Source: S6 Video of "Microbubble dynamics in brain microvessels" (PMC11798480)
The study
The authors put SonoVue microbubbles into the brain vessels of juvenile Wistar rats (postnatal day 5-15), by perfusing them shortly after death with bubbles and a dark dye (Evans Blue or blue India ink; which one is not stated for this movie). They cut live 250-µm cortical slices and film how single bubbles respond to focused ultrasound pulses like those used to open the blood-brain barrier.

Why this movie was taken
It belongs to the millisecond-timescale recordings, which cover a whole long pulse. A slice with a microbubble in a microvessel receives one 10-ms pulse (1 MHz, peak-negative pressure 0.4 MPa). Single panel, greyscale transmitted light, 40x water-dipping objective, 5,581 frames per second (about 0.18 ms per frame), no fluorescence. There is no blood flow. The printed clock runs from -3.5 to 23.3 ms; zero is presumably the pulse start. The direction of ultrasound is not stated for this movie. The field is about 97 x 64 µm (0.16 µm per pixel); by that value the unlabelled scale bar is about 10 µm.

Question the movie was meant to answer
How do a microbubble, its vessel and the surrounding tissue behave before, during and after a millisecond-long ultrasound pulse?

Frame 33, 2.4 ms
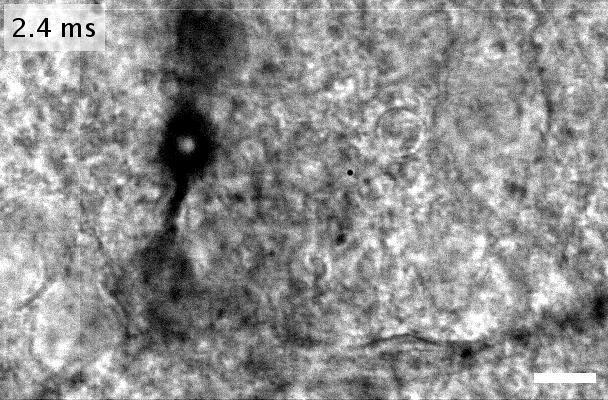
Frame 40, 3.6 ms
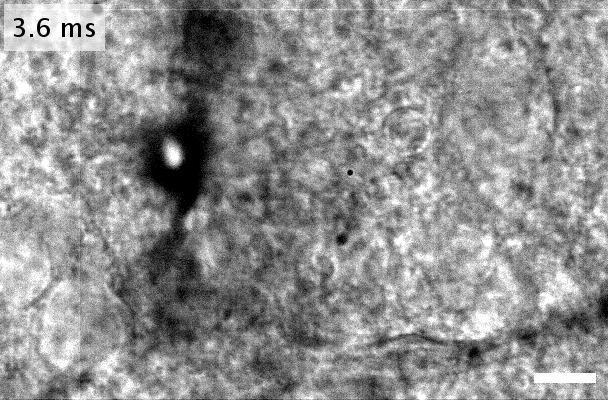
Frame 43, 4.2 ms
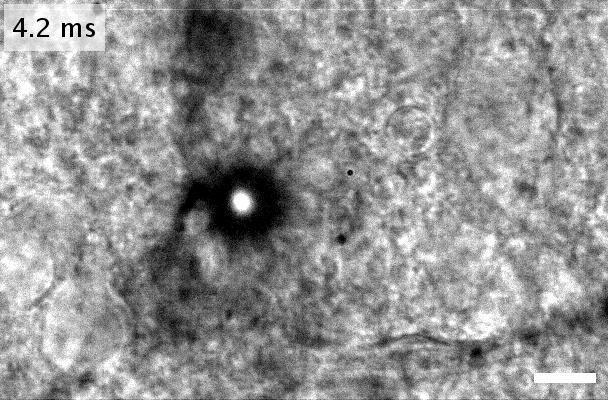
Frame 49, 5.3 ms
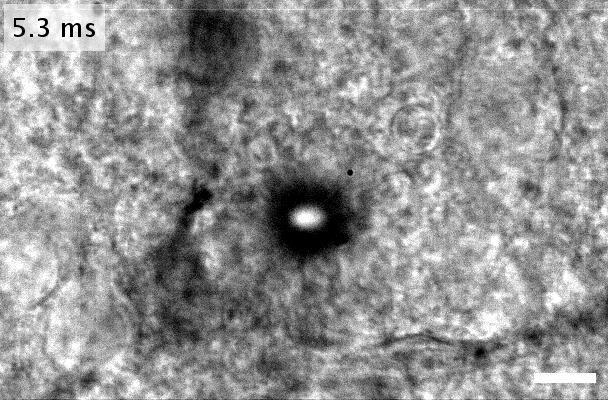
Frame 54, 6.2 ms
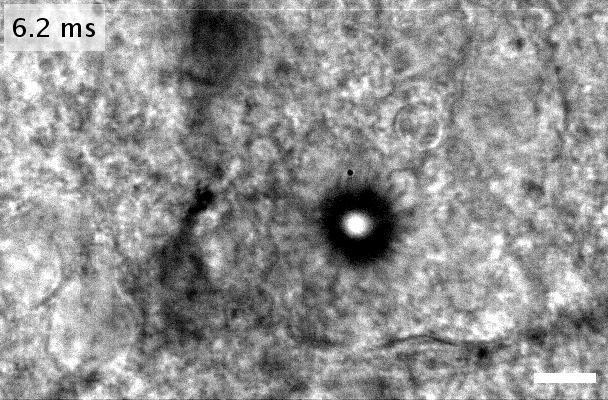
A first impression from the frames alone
The bubble appears to leave the capillary near where it first rested, not at the farthest point it reached. Seen: at 3.3-3.6 ms the bubble lies about one resting bubble width up the vessel from its start. At 4.2 ms the hooked neck, and by 4.9 ms the stub, lie almost exactly where the bubble first rested once the slice's sideways shift is allowed for (by eye). The bubble therefore slipped back before or while crossing the wall. Inference: the wall may have been weakened where the bubble touched it before and at pulse onset, so that a returning bubble found a prepared exit. A branch point, a gap in pericyte or endfoot cover, or a tail of gas anchored there are alternatives. The notes place the stub at the resting site but do not draw this consequence for where the wall fails.

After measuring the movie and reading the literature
Bubble backtracked before breaking out of a capillary
In one recording, an ultrasound-driven bubble that had been pushed up a brain capillary came back down and broke out through the side beside the place where it had first rested, but one such event cannot show that the wall there had been weakened beforehand.

Whether the capillary wall was weakened in advance cannot be tested here: there is one event, and no label for the wall. What can be tested is where the bubble left, and there the first reader was right.

When the pulse begins, a bubble about 6 µm across moves up its capillary, swells and stays there for about 3 ms before breaking into the brain tissue. The slice itself slides sideways by 4-5 µm, so every frame was registered to nearby tissue; eight separate patches give the same answer to within about half a micrometre.

In tissue coordinates the bubble rested at height 196-198 and reached height 142-147, 8-9 µm up the vessel. In frame 40 it was already coming back, enlarged and pressed to the left. In frame 41 its bright core sat just right of the vessel at height 191, and the former resting disc was wholly dark, darker than any equal disc placed higher up. One frame later the core was outside, tied to the vessel by a hooked neck at height 180-210. The stub left behind lies within 1.3 µm of the rest centre. The exit is 0-2.5 µm along the vessel from rest and 6-9 µm from the farthest point.

Several results limit this. The stub is not an independent mark of a hole, since a dye-filled neck already occupied that place. The driven bubble is 11-13 µm across, so its outline overlapped the upper part of the exit zone almost throughout (19 of 20 frames at height 185, but 8 of 20 at 195). The crossing falls within one frame interval, and straight and curved paths reproduce frame 41 equally well. The dark resting disc favours a return inside the vessel without proving it.

Earlier contact does not explain the site well, because the wall higher up was overlapped at least as often (20 of 20 frames). A plainer account is that the bubble, moving erratically as the paper describes, came back towards the narrow neck below its resting place and was driven through the side. That cause is inferred. A fixed weak point remains possible; in chick membrane vessels such events cluster near branch points, though no branch is visible here.

Neither other movie opened repeats the sequence. In S7 and Fig 5A the bubbles leave beside their resting places but never travelled away. In S4 a bubble ends blurred far from rest and may speak against the idea.

The paper says this bubble travelled up the vessel before exiting, and Fig 5B skips the crossing. The return is a small unreported detail of a published event.

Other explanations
1. Wall weakened by earlier contact (about 12%). For: exit beside rest; the exit level had been overlapped by the bubble (row 185 in 19 of 20 frames 21-40, row 190 in 15, row 195 in 8). Against: rows 155-170 were overlapped in 20 of 20, so contact time does not single out the exit; no wall marker, no visible leak before exit, no repeat.
2. Straight diagonal escape, with no return inside the lumen (about 15%). For: the line from the frame-40 to the frame-42 core meets the right wall at about y 180-185; straight and curved smear models of frame 41 fit equally well (r 0.864 and 0.866). Against: the wholly dark resting disc in frame 41. The exit would still be within about 2.5 µm of the rest centre.
3. Fixed weak point, such as a branch or a gap in pericyte or endfoot cover (about 12%). For: bubble events cluster near bifurcations in chick membrane vessels (PMC10945333). Against: no side branch visible there, though one out of plane would be missed; cell cover is unlabelled.
4. Stub is a gas tail or merely the old dye column (about 5% as a full explanation). Old dye very probably does account for the stub, but not for the hooked link in frames 42-44 or the dark disc in frame 41.
5. Registration or drift artefact (about 1%): eight single-patch registrations give the same result.

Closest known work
Nearest: PMC11798480 (opened; source). Same event; extravasation and erratic movement reported, exit site not analysed.
PMC10945333 (passages opened; chick chorioallantoic membrane, 1 MHz, 5 ms pulses): bubbles can move to the wall and extravasate; red cells then leak at the same discrete spot; events cluster near branch points. Differs: living flow, mostly higher pressures, and no comparison of exit with first resting site in the passages read.
PMC7605868 (passages opened; hydrogel channel): a single bubble deforms the wall, and some run along the wall instead of penetrating. No capillary and no return.
Left as new: only that, in this one event, the bubble came back most of the way to rest before or while crossing.

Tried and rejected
Whole-field drift as the cause: rejected. My earlier statement that the bubble pressed on the wall higher up for clearly longer: narrowed after measuring it. Contact was nearly as long at y 185 (19 of 20 frames) as at y 155-170 (20 of 20), falling to 8 of 20 at y 195. These counts are dark-outline widths of 28 px or more, and a few may include dye or nearby dark tissue. The automatic blob finder merged the resting bubble with the dye column, so rest was refitted as a disc. The core tracker latched onto tissue in several of frames 20-32; only frames 33 onwards are used. Smear modelling of frame 41 could not separate straight from curved paths. The stub as an independent mark of the puncture: rejected. S4 as a clean counterexample: unresolved, because the bubble blurs.

